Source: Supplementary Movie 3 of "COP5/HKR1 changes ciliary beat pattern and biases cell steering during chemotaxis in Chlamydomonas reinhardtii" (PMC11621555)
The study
The authors ask how the biciliate green alga Chlamydomonas reinhardtii steers in an ammonium gradient, which ciliary beat patterns it uses and which proteins are involved, comparing wild-type and mutant strains in several motility assays.

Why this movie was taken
It illustrates the homogeneous (non-gradient) swimming assay. Wild-type CC-125 cells swim in uniform TAP medium (7 mM ammonium), filmed with a 20x/N.A. 0.8 objective. Left: microscopy, no fluorescent marker described, scale bar 100 µm, clock in seconds. Middle and right: tracks of individual cells over time, each shifted to start at 0,0, axes in µm; middle coloured by speed (0 to about 140 µm/s), right by swimming angle (0 to π; the caption does not define how it is measured). Recorded at 30 fps for a stated 60 s; this file has 225 frames and its printed clock runs 0.0 to 53.8 s.

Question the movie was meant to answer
How do individual cells move, in speed and swimming angle, when there is no chemical gradient?

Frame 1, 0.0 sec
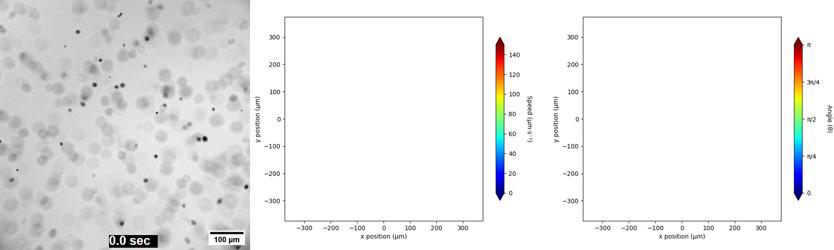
The system is a population of wild-type Chlamydomonas, green algae about 10 µm across, each swimming with two anterior cilia. From other work, dynein motors bend these cilia in a breaststroke at roughly 50 beats per second, pulling the cell forward at around 100 µm/s while its body rolls and traces a helix. The cilium nearer the eyespot (cis) and the farther one (trans) respond differently to calcium, so shifts in their balance or synchrony can turn the cell. In chemotaxis, ammonium sensing must somehow bias this steering. Here ammonium is uniform at 7 mM, so the cells have no chemical direction to follow, and the assay probes their baseline speed and turning. Without another cue such as light or flow, their paths should spread in all directions.

At time zero the cells are scattered through the depth of the medium without an obvious front or dense aggregate. Small, dark bodies lie near the focal plane, whereas the many broad, pale discs are probably cells above or below it, not larger cells. Swimmers can therefore enter or leave focus, which may shorten their tracks. The cilia are not resolved, and both track plots are empty, so this frame cannot yet show which cells are swimming.

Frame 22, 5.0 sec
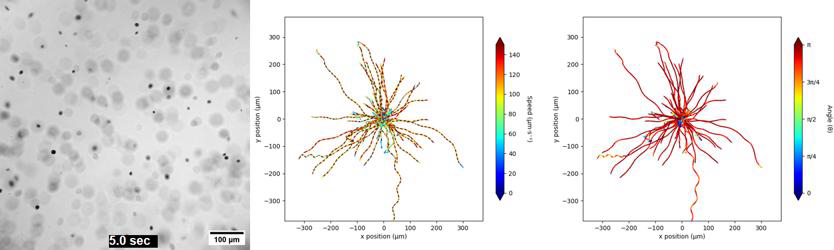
The cells are actively swimming, and without a chemical gradient their tracks leave the shared origin in every direction, as expected if nothing sets a common heading. The fastest cover about 130–150 µm in the first second and about 250 µm by 1.7 s, fitting near-synchronous breaststroke beating. Most tracks stay near π on the angle scale while running nearly straight, so π probably means little change of heading between steps. Their waves are probably the flattened view of helical swimming: one downward swimmer repeats its wave every 70 µm or so at about 140 µm/s, or about 2 Hz, matching the 1–2 Hz body roll known for this alga (PMC7617974). Another cell, to the lower left, breaks from a straight run at about 3.6 s into a tight zigzag, repeating every 30 µm or so at nearly 4 Hz with lower angles. That is faster than the usual roll, so its beat may have changed, although a tracking fault is possible.

Sharp turns are rare. One track to the lower left kinks by 1.7 s, and its angle drops. Brief slips of ciliary synchrony barely alter a cell's course in other work (PMC3973360), so a longer loss of synchrony, a collision or a tracking swap is likelier. A slower minority, mostly at 40–60 µm/s, stays close to the origin, and at least one focused cell only creeps, at about 4 µm/s. Some tracks stop growing, probably as cells leave focus or the field.

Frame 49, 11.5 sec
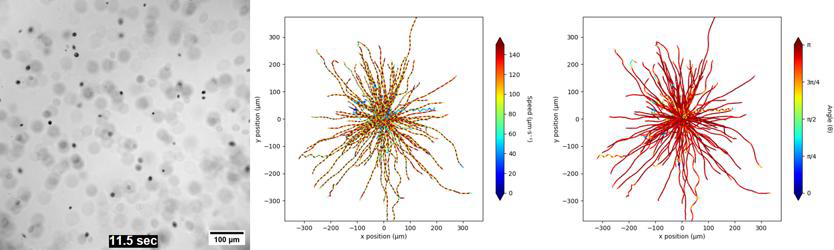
Over these 6.5 seconds, the population keeps its baseline behaviour: newly tracked cells fill the gaps between earlier paths and give a nearly even spread of headings, with no sign of a shared cue. The plots keep finished tracks, so this denser star records more swimmers rather than crowding. By the printed clock, most swimmers cover about 125–175 µm/s (about a tenth less if the recording lasted the stated 60 s), with angles near π, bending gently as if rotational noise or slight ciliary imbalance slowly shifts their course.

One cell hooks sharply at the upper left by 6.2 s, and its angle falls to about π/2. This supports reading π as straight motion, although the cause of the turn is unresolved.

A slow cell emerges to the right and zigzags to about 190 µm by 11.5 s, gaining about 45–50 µm/s, only a third of the usual net speed. Its sustained travel across the plane makes swimming mainly in depth an unlikely explanation for this cell; weaker or uneven ciliary beating, giving a wide helix for its forward progress, is more plausible.

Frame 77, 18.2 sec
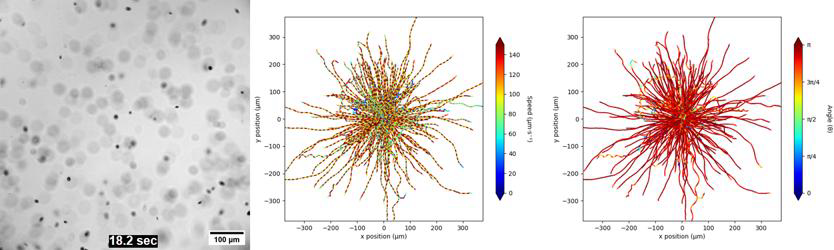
Cells keep swimming without a shared heading, and the new information here is that speed and steering can vary separately. By 14.9 s one cell is running rightward with a net gain of about 75–95 µm/s, roughly half the usual, yet after a short dogleg its path bends in smooth arcs, its angle stays near π, and it leaves the plotted range by 16.3 s. The earlier slow zigzagger, by contrast, had lower angles. Slow swimming therefore need not mean poor steering: this cell's two cilia are probably still balanced but beat more slowly or with smaller strokes, although steady travel at a tilt to the focal plane could also lower its measured speed.

A few other cells barely advance, including one to the upper right at below about 40 µm/s, while most new cells still run fast and nearly straight. Several of these reach the left edge of the plot, but track length also depends on how long a cell stays in focus, so this is weak evidence for any directional bias.

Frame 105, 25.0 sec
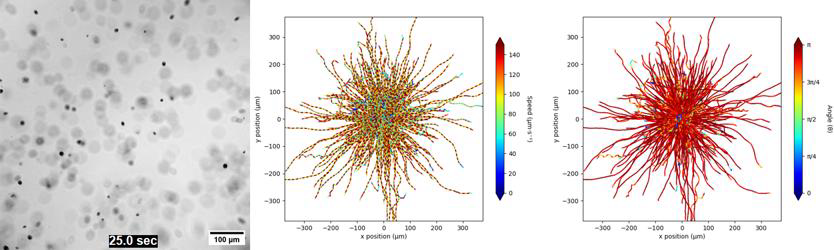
The swimmers keep dispersing without a common heading. Several newly tracked cells run down past the edge of the plot and another runs up past it, nearly all with angles near π.

The clearest new point is that the sample also holds cells that are not swimming. Many pale discs, including an overlapping pair, keep their positions over these 6.8 seconds while focused cells dart past them. So the first note's picture of swimmers moving in and out of focus does not fit these discs. They are probably cells resting on or stuck to a chamber wall, since *Chlamydomonas* is known to adhere to surfaces through its cilia, although dirt could look similar. Their fixed positions also argue against strong bulk flow carrying the tracks, at least at that depth.

Near the origin, low-angle patches show by 21.6 and 25.0 s, as they did within the first five seconds. These could be cells turning sharply, but in barely advancing cells small wobbles alone would scramble the angle, so they are not clear evidence of active steering.

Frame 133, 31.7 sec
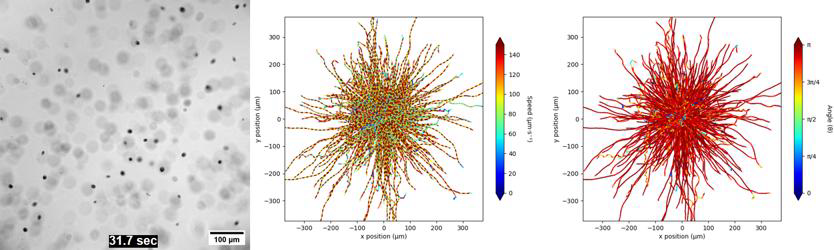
The cells keep up the same fast, nearly straight swimming half a minute in, so nothing suggests that uniform ammonium gradually slows them or draws them into a common heading. New runs leave the plotted range both upward and to the lower left by 29.5 s, mostly at angles near π.

Sharp course changes remain rare. One runs into slow, lower-angle steps roughly 400 µm from its start, at the lower right, by 29.5 s. The cell may have paused and reoriented, but tracking error as it blurred is also possible.

The last note's stationary discs need refining: several, including the overlapping pair, still hold position, but others vanish or appear, so blurred swimmers crossing other depths probably mix with settled cells.

Most tracks also alternate regularly between faster and slower steps. At 30 fps, individual strokes at about 50 Hz cannot be followed, so this shared rhythm probably reflects sampling more than real bursts; the average speed is the safer measure.

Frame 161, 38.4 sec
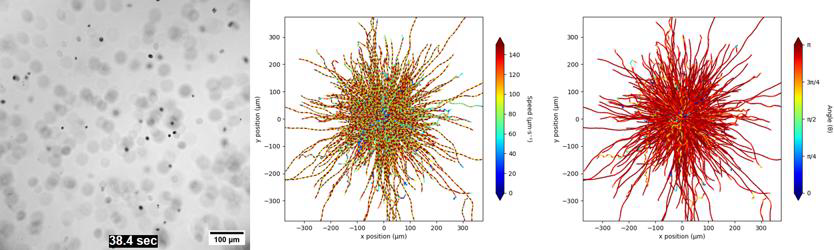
The cells keep spreading without a common heading, and new fast runs leave the plotted range toward the upper right and right by 38.4 s. The informative event is at the lower right: a new fast run, already about 400 µm from its start, bends from a diagonal course to straight down within about half a second and leaves the range by 32.9 s. At 34.5 s a second leg enters beside it and climbs until 35.2 s, forming a narrow arch. This leg has no separate path from the origin, so the same cell probably reversed outside the plotted range and came back, although a tracking swap remains possible. The turn itself is unseen, and the legs lie only some 35 µm apart, so it could have been tight rather than gradual. The visible bend stays mostly near π, which refines the earlier reading: π means little turning per step, yet small turns can add up to a clear change of course. A slight, sustained imbalance between the cilia could bend the path this way.

Another cell, at the lower left of the origin, creeps along at roughly 20–40 µm/s, probably a weak swimmer, though drift or steep swimming in depth could contribute.

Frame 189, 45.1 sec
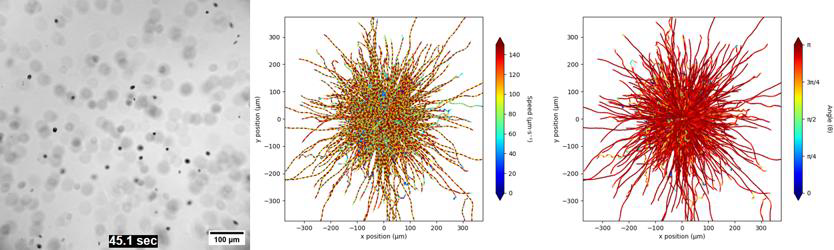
The population keeps its unbiased, fast swimming. New runs mostly fill gaps among existing tracks, a few at the upper left reaching about 300 µm, nearly all with angles close to π, so 45 seconds in uniform ammonium has not visibly changed baseline steering.

One sharply focused cell barely moves: it creeps steadily in one direction, about 20 µm over the interval, or about 3 µm/s, while neighbouring pale discs hold position and other cells dart past. A second focused cell, near a corner of the field, creeps along a different, nearly opposite course at about 10 µm/s. Stage drift or one uniform flow therefore cannot explain both. The cells may have inactive cilia and be carried by weak, uneven local currents. Gliding, in which motors inside adhered cilia drag the cell along, is a poorer fit: in other work it runs at about 0.9 µm/s in two-ciliated cells and 1.5 µm/s in one-ciliated mutants (PMC3679542), and no surface contact is visible here.

Another slow track shows steps below about 20–30 µm/s some 90 µm above the origin. The speed differences thus probably include separate motile states, not just swimmers of varying strength.

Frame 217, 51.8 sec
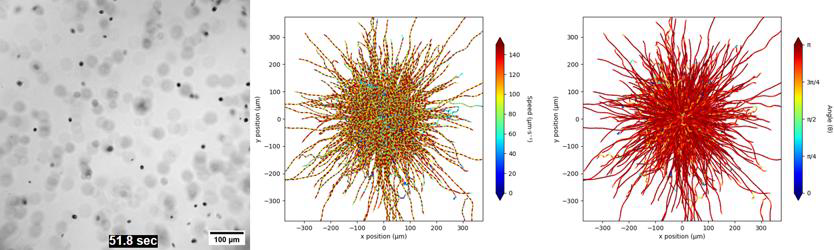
The swimmers keep their unbiased, nearly straight runs. New tracks fill most of the gap just left of straight down, and angles stay near π, so 50 seconds in uniform ammonium still brings no common heading or general slowing.

One cell now makes the clearest turn so far. It arrives to the right of the origin at ordinary speed with its angle near π. Then, about 290 µm from its start, it slows to roughly 50 µm/s and hooks back on itself between about 48.5 and 49.2 s, with lower angles through a bend only some 30 µm across. Slowing and turning thus happen together here, as expected if the two cilia briefly stop pulling equally. In other work, cells in the dark switch at random between synchronous and asynchronous beating (PMC10319813), which could produce such a turn, though motion in depth or a tracking error is also possible. A slow track also grows to the upper left of the origin over the same period.

In the sample, two neighbouring out-of-focus bodies merge into a darker, irregular patch by 47.3 s, which persists and creeps slightly while nearby discs stay fixed. These may be loosely associated cells, but overlap at different depths could look the same.

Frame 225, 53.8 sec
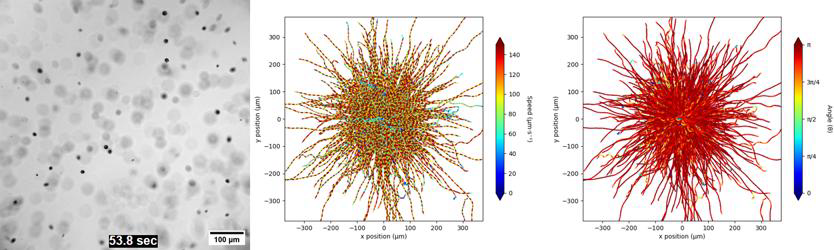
The cells finish the movie as they began, swimming fast without a common heading. One run now reaches about 350 µm toward the upper left, and another leaves the plot on the right, with angles still mostly near π. A new slow run also extends about 100 µm left of the origin, mainly at 40–60 µm/s, so slow swimmers persist to the end.

The dark, irregular patch loosens within about a second and resolves into at least three pale discs, some of which drift apart while nearby discs hold position. The last note's merger of two bodies therefore understated its membership and was not lasting. Their separation, well below normal swimming speed, fits weakly attached cells coming loose, perhaps by ciliary beating, though chance overlap of cells at different depths remains possible.

Overall, in uniform ammonium most wild-type cells hold fairly straight courses, with occasional turns and a slower minority. Followed through the whole movie, 272 swimmer segments point almost evenly in all directions, and their median speed stays at about 145–160 µm/s from the first fifth of the movie to the last. The unresolved cilia leave the beat changes behind those turns unknown.

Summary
*Chlamydomonas* swims by breaststroke beating of two anterior cilia, and imbalance between them can turn the cell. With ammonium uniform, wild-type cells had no chemical direction to follow, and their tracks left the shared origin in all directions within 5 s. By the printed clock the median swimmer ran at about 155 µm/s (about 140 if the recording lasted the stated 60 s), along gently bending, often wavy paths with angles near π. One clear wave repeated at about 2 Hz, close to the known 1–2 Hz body roll (PMC7617974), so the waves are probably flattened helices. New tracks kept filling a roughly even star to 53.8 s, without visible slowing or a common heading.

Departures from this were few. One cell zigzagged tightly from 3.6 s, one hooked sharply by 6.2 s, a probable reversal left and re-entered the plot between 32.9 and 34.5 s, and a fast cell slowed and hooked back at 48.5–49.2 s. A slower minority, at about 40–95 µm/s, included both zigzagging and nearly straight swimmers. Many bodies stayed in place while others swam past, so probably settled cells shared the chamber, and a few focused cells only crept. A dark patch formed by 47.3 s and loosened by 53.8 s. The cilia were never resolved.

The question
The movie answers this partly. Without a gradient, most cells swim fast and fairly straight in individually different directions, with occasional turns and a slower minority. The 11.5, 31.7 and 53.8 s frames show this best: tracks radiate all round, mostly fast and near π. Headings of 272 swimmer segments show almost no preferred direction.

Several limits remain. Reading π as straight swimming is an inference, supported by lower angles at the hooks. Tracks end when cells leave focus, depth motion is unseen, and dense overlap hides the slow tracks near the origin. The plots give no distribution or turning rate. Without a gradient or mutant for comparison, the movie cannot show how ammonium changes steering or which proteins act.

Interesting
First, speed and steering may vary separately: by 14.9 s one cell at about half the usual speed held a smooth course near π, while an earlier, slower one zigzagged at lower angles. Beat frequency and ciliary balance may therefore differ independently between cells. Confidence is moderate, since tilted swimming lowers measured speed. Three-dimensional tracking with high-speed imaging of both cilia would test this.

Second, the hook at 48.5–49.2 s couples slowing with a sharp turn: a fast, straight cell dropped to roughly 50 µm/s and turned back within about 30 µm. A spell of unequal or asynchronous cis and trans beating could do this without any chemical cue. Confidence is low to moderate, because motion in depth or a tracking error could mimic it. The arch near 33–35 s may be another reversal, but its turn lay outside the plot. High-speed ciliary imaging during such turns would help.

Third, focused cells crept at about 3 and 10 µm/s in nearly opposite directions by 45.1 s, both faster than the 0.9–1.5 µm/s reported for gliding (PMC3679542). Inactive cells in uneven local currents are more likely than gliding, and the patch that loosened may reflect weak adhesion. Confidence is low. Focusing on the wall, tracer beads, and blocking the intraflagellar transport motors that drive gliding would separate these.

